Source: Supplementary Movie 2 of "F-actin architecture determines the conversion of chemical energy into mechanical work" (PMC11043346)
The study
There are no cells. The authors mix purified actin, skeletal muscle myosin II and a coupled-enzyme ATP assay, and enclose the mix in lipid-covered water-in-oil droplets. They film the actin network and measure ATP use in the same droplet, to ask how network organisation relates to myosin's energy use and mechanical work.

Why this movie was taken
It belongs to the first experiments, which set up the method with actin alone as the filament network (6 µM, no added crosslinkers or nucleators) and varied myosin. Columns, left to right: 12.5, 25 and 50 nM myosin. Top row: actin (red) and myosin (green), so overlap looks yellow. Bottom row: NADH fluorescence (white) for the same conditions; NADH is used up one-for-one as ADP is turned back into ATP, so its signal is a readout of ATP consumed. Spinning-disk confocal for the proteins; the printed clock runs from 0 to 20 min over 21 frames. Scale bars 10 µm, drawn at different lengths in different panels.

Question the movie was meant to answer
How do the actin network, the myosin and the NADH signal behave over time at each myosin concentration?

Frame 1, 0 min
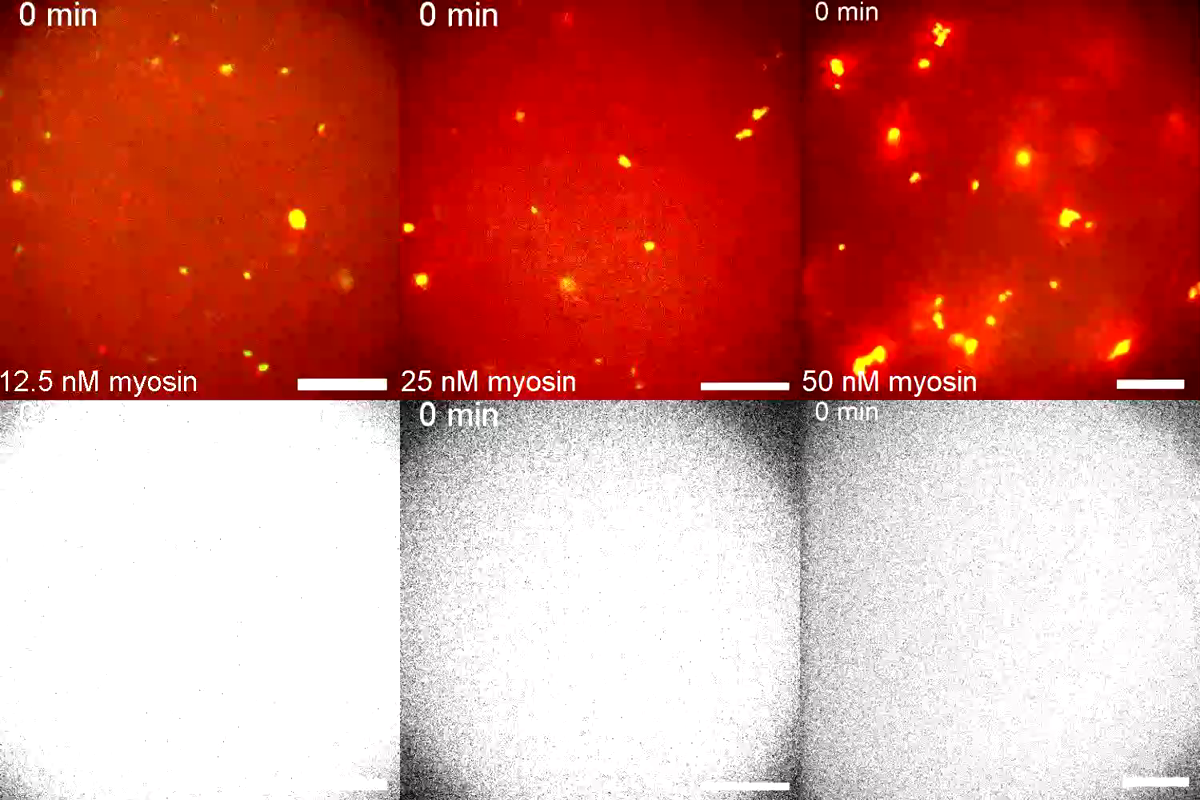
Each droplet is a minimal contractile system: actin filaments serve as tracks, and skeletal muscle myosin II hydrolyses ATP to pull on them. This myosin normally assembles into bipolar thick filaments, whose many heads, each bound only briefly, can slide actin from both ends. With no added crosslinkers, only myosin itself can link filaments. In other uncrosslinked actin networks, myosin above a critical density can provide enough links to drive contraction, while below it sliding stays local (PMC5007339). The coupled enzymes (typically pyruvate kinase and lactate dehydrogenase) regenerate ATP and oxidise one fluorescent NADH per ADP, so falling NADH will report how fast the motors spend fuel as their dose rises fourfold.

At time zero, actin at 12.5 and 25 nM myosin is spread almost evenly, with no resolved bundles and only sparse myosin puncta, probably clusters of thick filaments. At 50 nM, myosin already forms more and larger clusters, and actin is gathered into about ten separate patches around them. Motors have probably begun gathering actin before recording started, although preformed aggregates could contribute.

NADH is plentiful in all three droplets. It saturates the display at 12.5 nM and looks weaker at 50 nM, which could reflect earlier ATP use, but loading or display differences could do the same; the rate of decline will be the better test.

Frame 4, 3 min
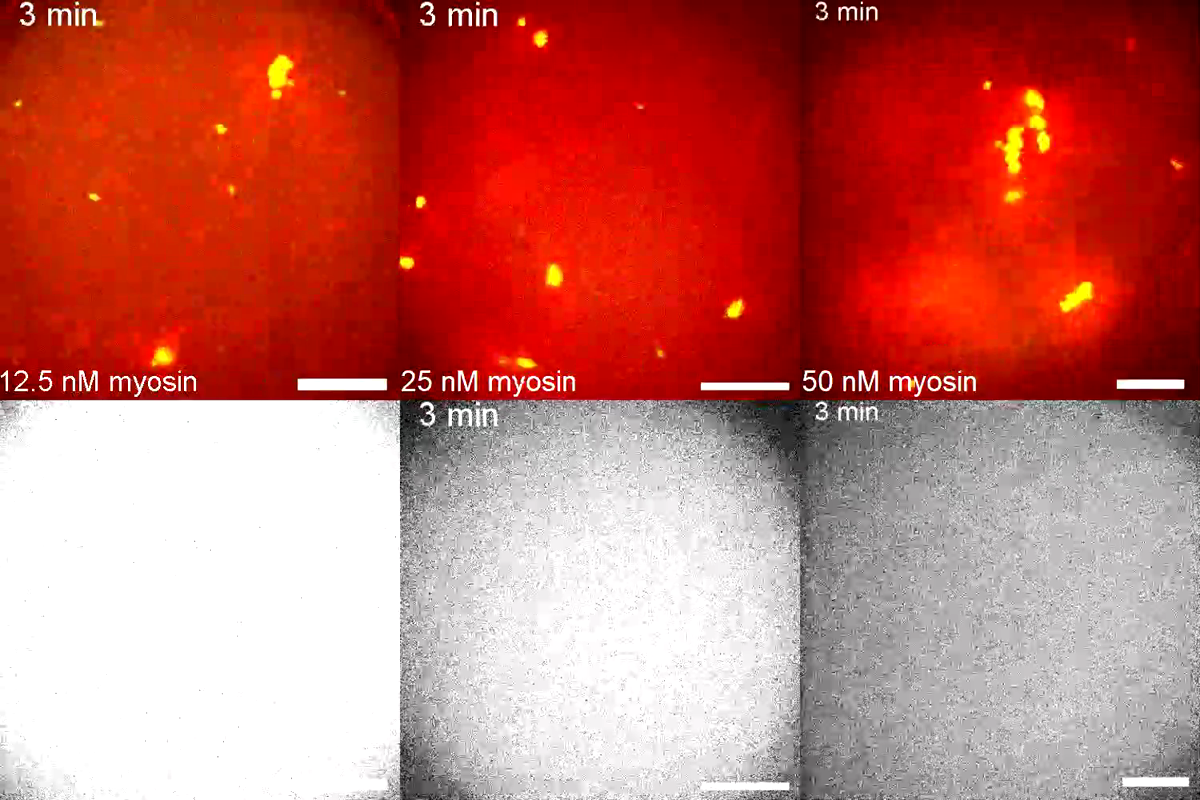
Myosin is burning ATP fastest where it is most abundant: over three minutes NADH near the droplet rim, where the display is not clipped, falls by about a third at 50 nM and about a seventh at 25 nM. At 12.5 nM the display is still saturated, so a small decline would be hidden. Bleaching may contribute, but the steeper fall at 50 nM fits more motor heads cycling. NADH falls across the whole droplet although myosin is clustered, as expected for small molecules that diffuse across it within seconds.

At 50 nM the network is contracting in steps: about ten actin patches, each around myosin, come together into three large actin-rich masses. Myosin clusters meanwhile draw into a chain within one mass and a persistent large aggregate within another. Motors probably pull neighbouring patches together through shared filaments, though clusters leaving the focal plane also thin the field. At 12.5 nM, neighbouring puncta gather and seem to merge, and an actin-rich patch about 10 µm wide builds around them, a local version of the same process. At 25 nM, actin begins to brighten toward the interior but has not separated from the rim, so any contraction there is still slight.

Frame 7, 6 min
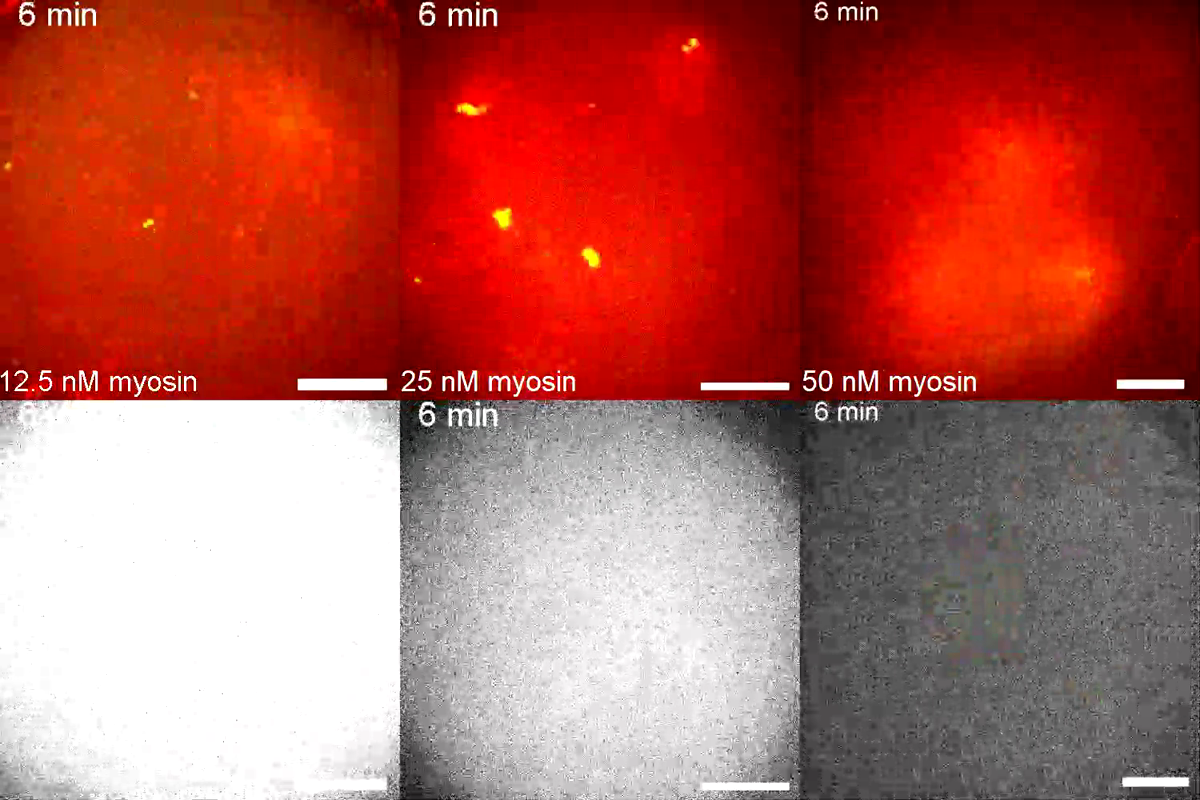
Myosin has pulled the 50 nM network into a single body: the three actin-rich masses join, and one closes on the other two by about 5 µm, leaving one three-lobed mass while actin near the rim dims. In a companion droplet whose myosin is inhibited with s-nitro-blebbistatin (Supplementary Movie 3), clusters stay scattered and no such mass forms, so motor activity is the likely cause. The chain of myosin draws into a compact clump and then disappears, and the large aggregate fades to a faint spot.

NADH at 50 nM falls steadily to dark grey, while 25 nM dims more slowly and 12.5 nM remains saturated except near its edges. The steady loss suggests that regeneration keeps ATP available and that motors stay active elsewhere in the droplet, so the clusters have probably moved out of the focal plane, perhaps carried by contraction in depth, rather than dissolved.

At 25 nM, actin now gathers too: the interior brightens over a widening area, and a separate patch visible only in the actin signal appears before a myosin cluster sharpens beside it, as if clusters arrive with actin around them. At 12.5 nM, the biggest cluster gives way to a diffuse glow, but the actin-rich patch it gathered remains.

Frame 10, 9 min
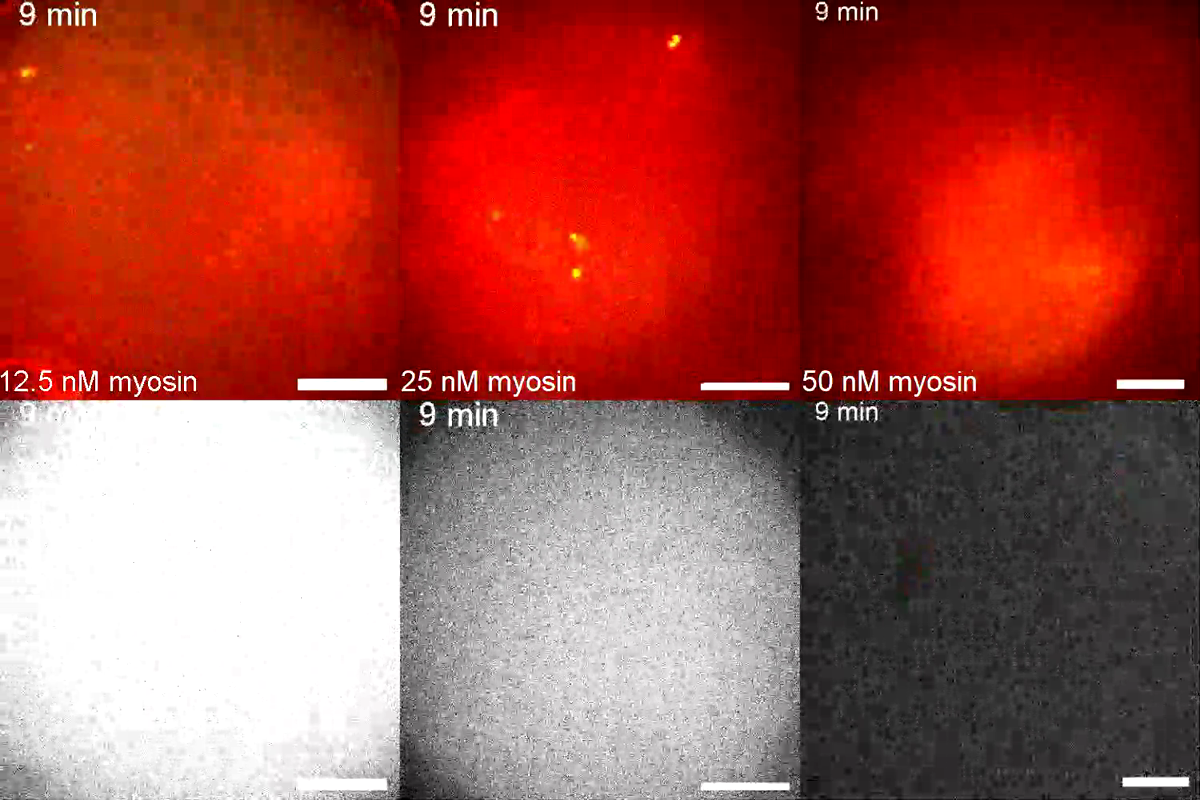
At 50 nM, myosin has nearly used up the assay's NADH: the signal falls from dark grey to near black, with smaller steps toward the end. That slowing probably reflects an approaching detection floor or scarce NADH rather than idle motors. Pyruvate kinase can regenerate ATP without NADH while its phosphate donor lasts, so a dark droplet need not be out of fuel. NADH at 25 nM dims only modestly, and 12.5 nM is still saturated, with slightly wider shading at its edges.

The contracted actin at 50 nM loses its three lobes and rounds into a single mass roughly 33 µm across, about a tenth smaller in area, as the surrounding actin darkens. Continued pulling within one connected network would do this, although some of the change could be movement in depth.

At 25 nM, actin is becoming uneven: its bright interior keeps filling in while the rim on one side darkens, the sign of filaments being drawn inward. Myosin clusters appear and leave within a minute. A faint spot about 4 µm from the central cluster sharpens almost in place as a brighter, more distant one vanishes, so this exchange is better explained by clusters crossing the focal plane than by one being pulled rapidly to its neighbour.

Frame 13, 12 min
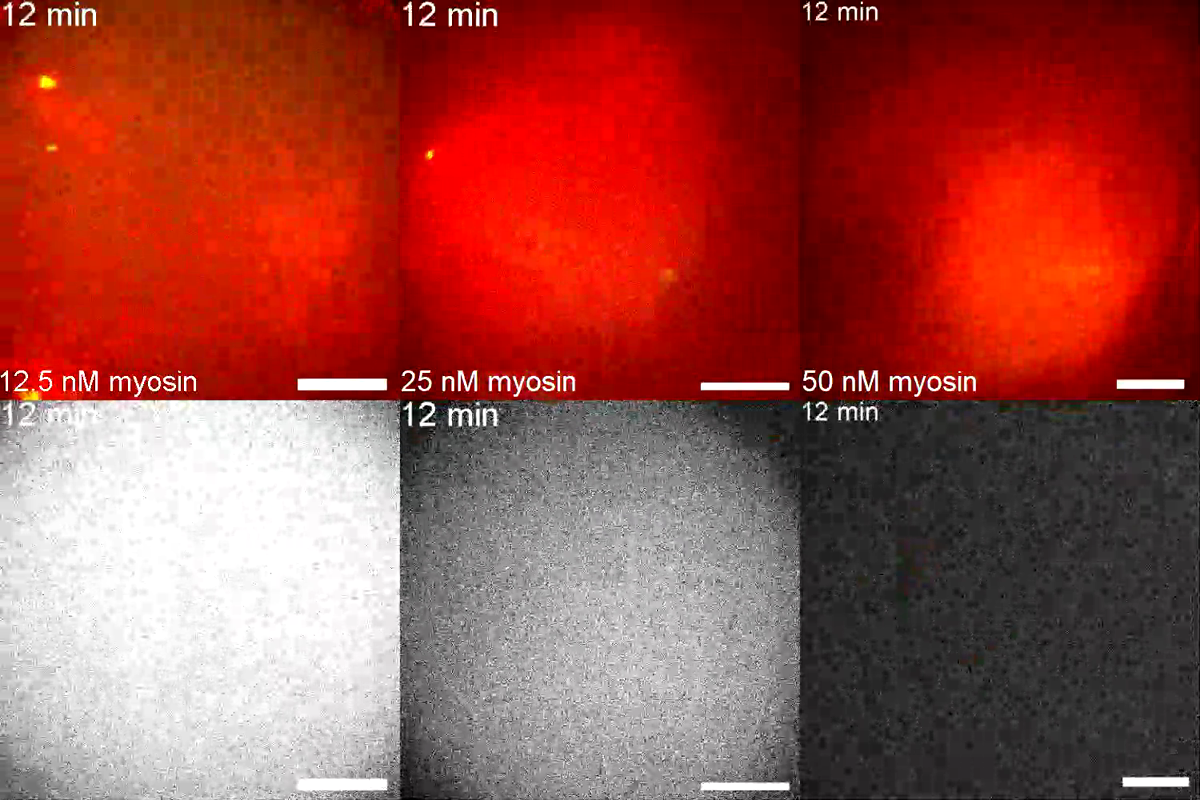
Myosin at 25 nM is now gathering actin on the scale of the droplet. The bright actin area pulls back from one side by about 2 µm while staying bright inside, and a myosin cluster at its margin moves inward by about 3 µm before leaving view. Bleaching alone would dim the interior as well, and the NADH outline stays in place, so the actin is moving within the droplet. This is slower and looser than at 50 nM, as expected with half the motors linking the filaments.

At 12.5 nM, NADH finally comes off display saturation, dimming toward the edges and turning mottled inside. Saturation probably hid earlier loss, so this does not mark when ATP use began. Droplets without myosin also lose NADH signal slowly (Supplementary Movie 1), so only part of this dimming need be motor work. At 25 nM, NADH falls steadily to mid-grey, while 50 nM stays at its floor, where the readout can no longer track myosin activity.

Two clusters near one side at 12.5 nM shift about 2.5 µm in the same direction, beside an actin-rich patch. Another pair appears, moves together at nearly constant spacing, then leaves view. Carriage by a shared network or fluid flow explains this better than motors pulling neighbours together. At 50 nM, the actin mass keeps narrowing, mainly from one side.

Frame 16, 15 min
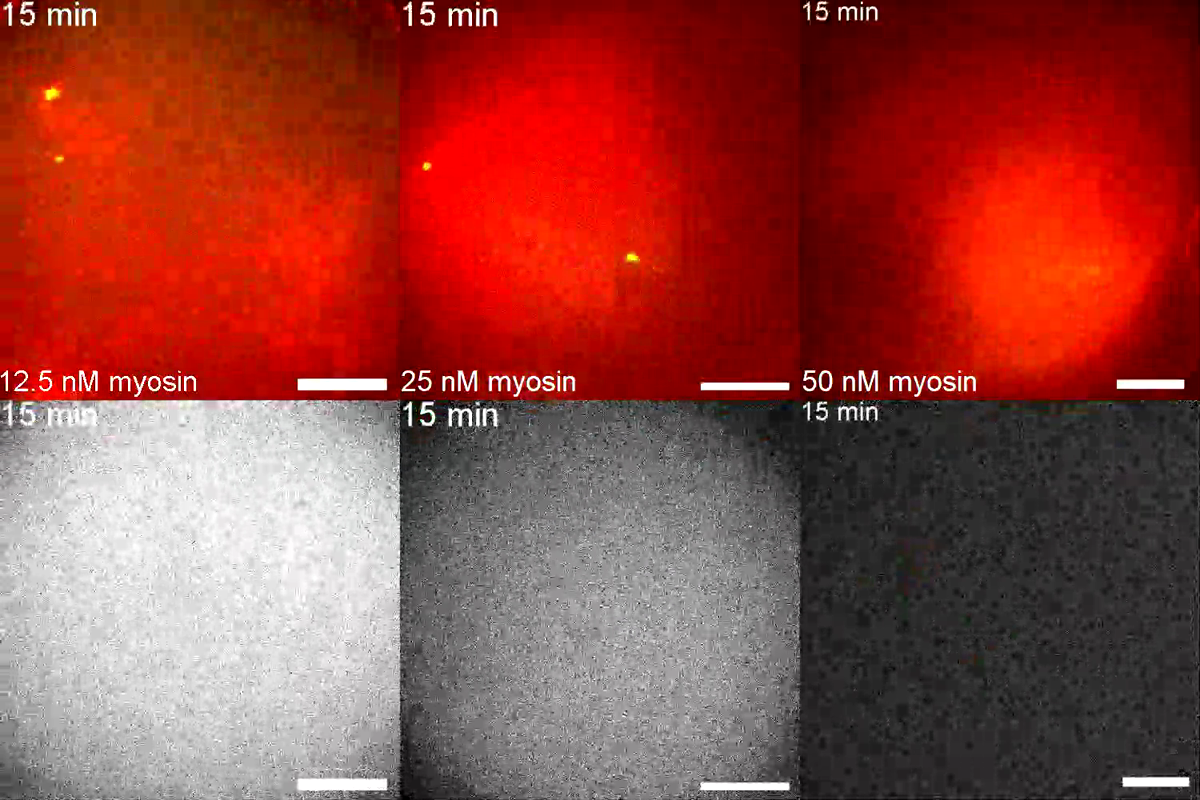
Myosin keeps contracting the actin at 25 nM while it burns ATP. The bright actin area retreats by another 2–3 µm on one side and shrinks by about a tenth, and its interior stays bright. A myosin cluster at this retreating margin sharpens into focus and travels inward by about 4–5 µm, in the same direction as the actin, so it is probably carried by or pulling on the contracting network. Another cluster on the opposite margin shifts about 1.3 µm in a different direction, so uniform droplet drift cannot explain both, and the NADH outline does not move.

At 12.5 nM, NADH falls from mostly saturated to light grey throughout the droplet, so its loss can now be followed. At 25 nM it dims by a smaller visible step, but display clipping prevents fair comparison of the rates, and bleaching adds to both declines. NADH at 50 nM remains at its floor.

The two myosin clusters at 12.5 nM travel another 1.5 µm or so together, keeping their spacing, which again favours carriage by a shared network or flow; actin on the opposite side of the droplet slowly dims.

The actin mass at 50 nM keeps its size but shifts about 1.5 µm toward the droplet edge, so compaction has nearly stalled. The network may be near a force balance, or its motors may be short of ATP; exhausted NADH cannot distinguish these.

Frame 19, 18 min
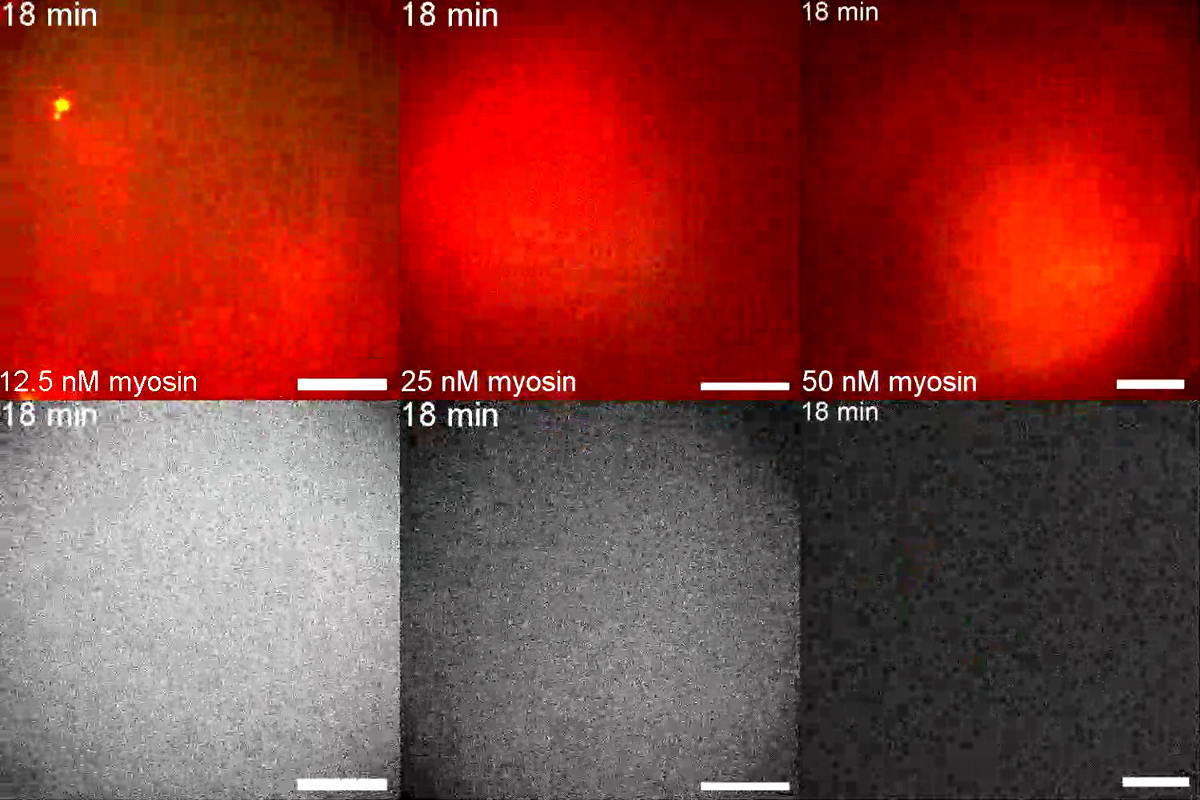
NADH in the two lower-dose droplets keeps falling by small, similar steps each minute, to middling grey at 12.5 nM and dark grey at 25 nM, consistent with myosin still hydrolysing ATP. At 50 nM the readout stays at its floor. The actin mass there holds nearly the same size and drifts another 1.5 µm or so toward the edge, so compaction remains slow.

At 12.5 nM, the larger myosin cluster advances about 1.5 µm, while its spacing to the smaller one shrinks from roughly 7 to 6.5 µm before the smaller one leaves view. That weakens my reading of fixed spacing, although depth motion could account for so small a change. A satellite beside the larger cluster is already present while the distant one is still visible, so it is not that cluster being captured.

At 25 nM, the margin cluster moves inward a little further and fades, and both clusters have disappeared by 17 min while NADH keeps falling, so ATP use does not depend on clusters in this plane. The bright actin continues to draw in slowly, losing a little under a tenth of its area, and has become a compact, rounded mass set to one side with dim surroundings. The network therefore keeps contracting slowly after myosin clusters leave the plane.

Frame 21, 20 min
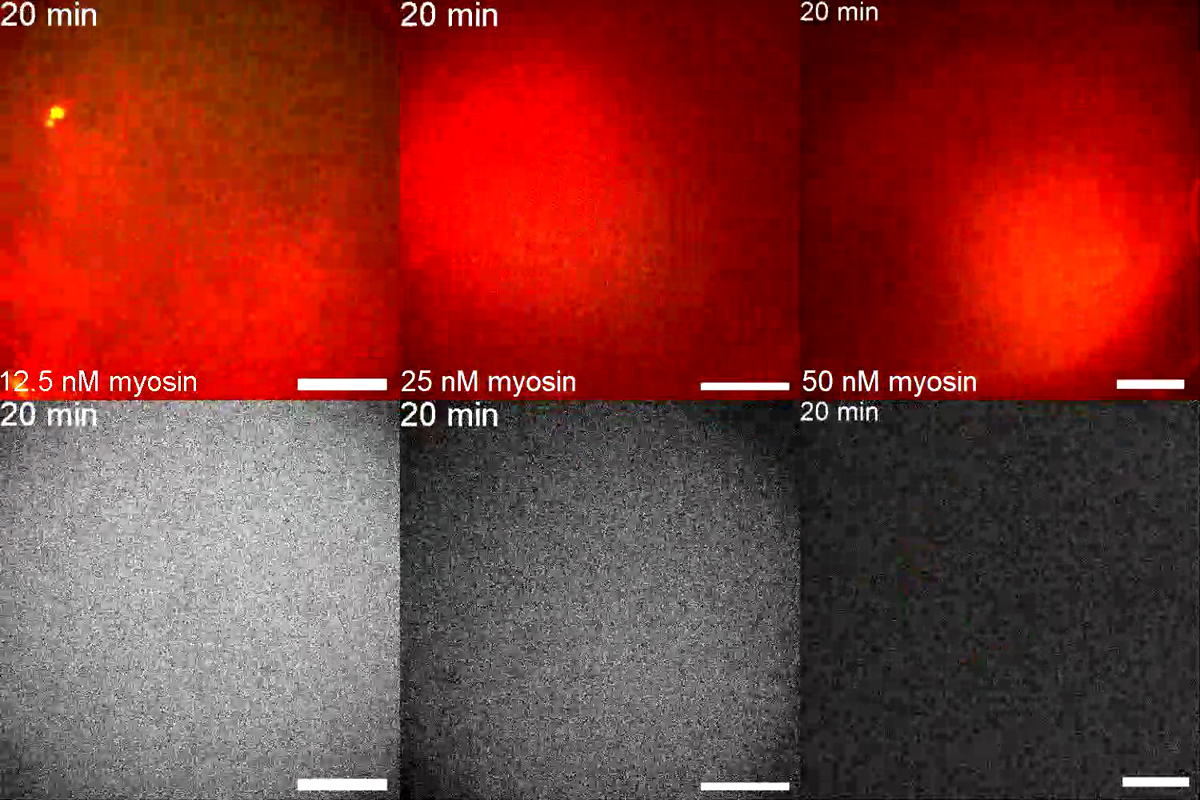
NADH dims slightly further to mid-grey at 12.5 nM and stays clearly lower at 25 nM as the recording ends, while 50 nM remains at its floor. The order of NADH loss follows motor dose. Near the rim, the signal has lost roughly 70% at 25 nM and 60% at 12.5 nM, against about 40% in companion droplets without myosin (Supplementary Movie 1). Much of the decline at the lowest dose may therefore be bleaching or other background loss.

At 12.5 nM, the main myosin cluster and its satellite move together by about 1 µm, mostly in the last minute, and stay roughly 1 µm apart. They are probably tethered to the same filaments and carried as a unit, rather than fusing. Actin brightens in patches on one side and stays dim on the other, so filaments are being redistributed, but no bundles or dense aster form.

The actin mass at 50 nM narrows by perhaps 2 µm, mainly on its inner side; slow gathering may continue, or the mass may be shifting in depth. At 25 nM, the rounded mass shifts about 1.5 µm further toward one side with little change in size. Both end as single contracted bodies although no crosslinker was added, so myosin itself probably supplied the links that carry its force. At 12.5 nM, more of the motor work probably dissipates in local sliding.

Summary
Skeletal myosin II hydrolyses ATP as it pulls on actin. Coupled enzymes rebuild the ATP, oxidising one NADH per ADP, so falling NADH tracks fuel use. At 0 min, myosin sits in sparse clusters in nearly even actin at 12.5 and 25 nM; at 50 nM, larger clusters sit in about ten actin patches. The 50 nM patches gather into three masses by 3 min and join into one by 6 min, as most myosin clusters leave view and NADH falls to dark grey. NADH reaches its floor near 9 min. The mass rounds up and narrows until about 12 min, then changes slowly, losing about a quarter of its area between 6 and 20 min.

At 25 nM the same process is slower. Actin brightens inside from about 2 min, and from about 8 min pulls back from one side, ending as a rounded, off-centre mass about 27 µm across. At 12.5 nM, actin gathers only into loose patches and slowly redistributes toward one side. NADH dims steadily at 25 nM; at 12.5 nM it leaves display saturation near 12 min and is mid-grey at 20 min. With no added crosslinkers, myosin itself probably links the filaments.

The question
The movie answers most of this. NADH falls first at 50 nM, then 25, then 12.5 (6, 12 and 20 min). This fits ATP use rising with motor dose, but saturation, the 50 nM floor, unequal starting signals and one droplet per dose prevent comparing rates. Droplets without myosin in Supplementary Movie 1 lose about 40% of their rim NADH signal in 20 min, so background loss is a sizeable part of the 12.5 nM decline. Actin contracts into one mass at 50 nM (0 to 12 min), more slowly at 25 nM (2 to 20 min), and stays broadly dispersed at 12.5 nM. Myosin forms mobile clusters, most abundant at 50 nM at 0 min. Other untreated 50 nM droplets also contract, while one with s-nitro-blebbistatin does not (Supplementary Movies 1 and 3), so depth motion alone is unlikely; how much contraction occurs in depth is unresolved.

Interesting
1. ATP use does not follow the clusters in view. NADH keeps falling at 50 nM as clusters vanish by 6 min, and at 25 nM after they vanish late on. At 25 nM the loss exceeds that in droplets without myosin. Dispersed motors, or clusters at other depths, may do most of the hydrolysis. The mismatch is clear, its cause uncertain. Whole-droplet stacks would locate the myosin.

2. At 50 nM, the actin mass still narrows slightly after NADH reaches its floor. Remaining ATP could power slow contraction, or motors short of ATP could lock filaments together; depth drift or bleaching could mimic both. Confidence is low. Adding extra NADH and phosphate donor, or blebbistatin at that moment, while imaging in depth would help.

3. Contraction without crosslinkers rises steeply with myosin: loose patches at 12.5 nM, a slow single mass at 25 nM, a fast one at 50 nM. This fits a critical motor density for connecting the network, as seen in uncrosslinked two-dimensional networks (PMC5007339). Confidence is moderate, with one droplet per dose here. Finer dose steps, replicates and depth stacks would test it.

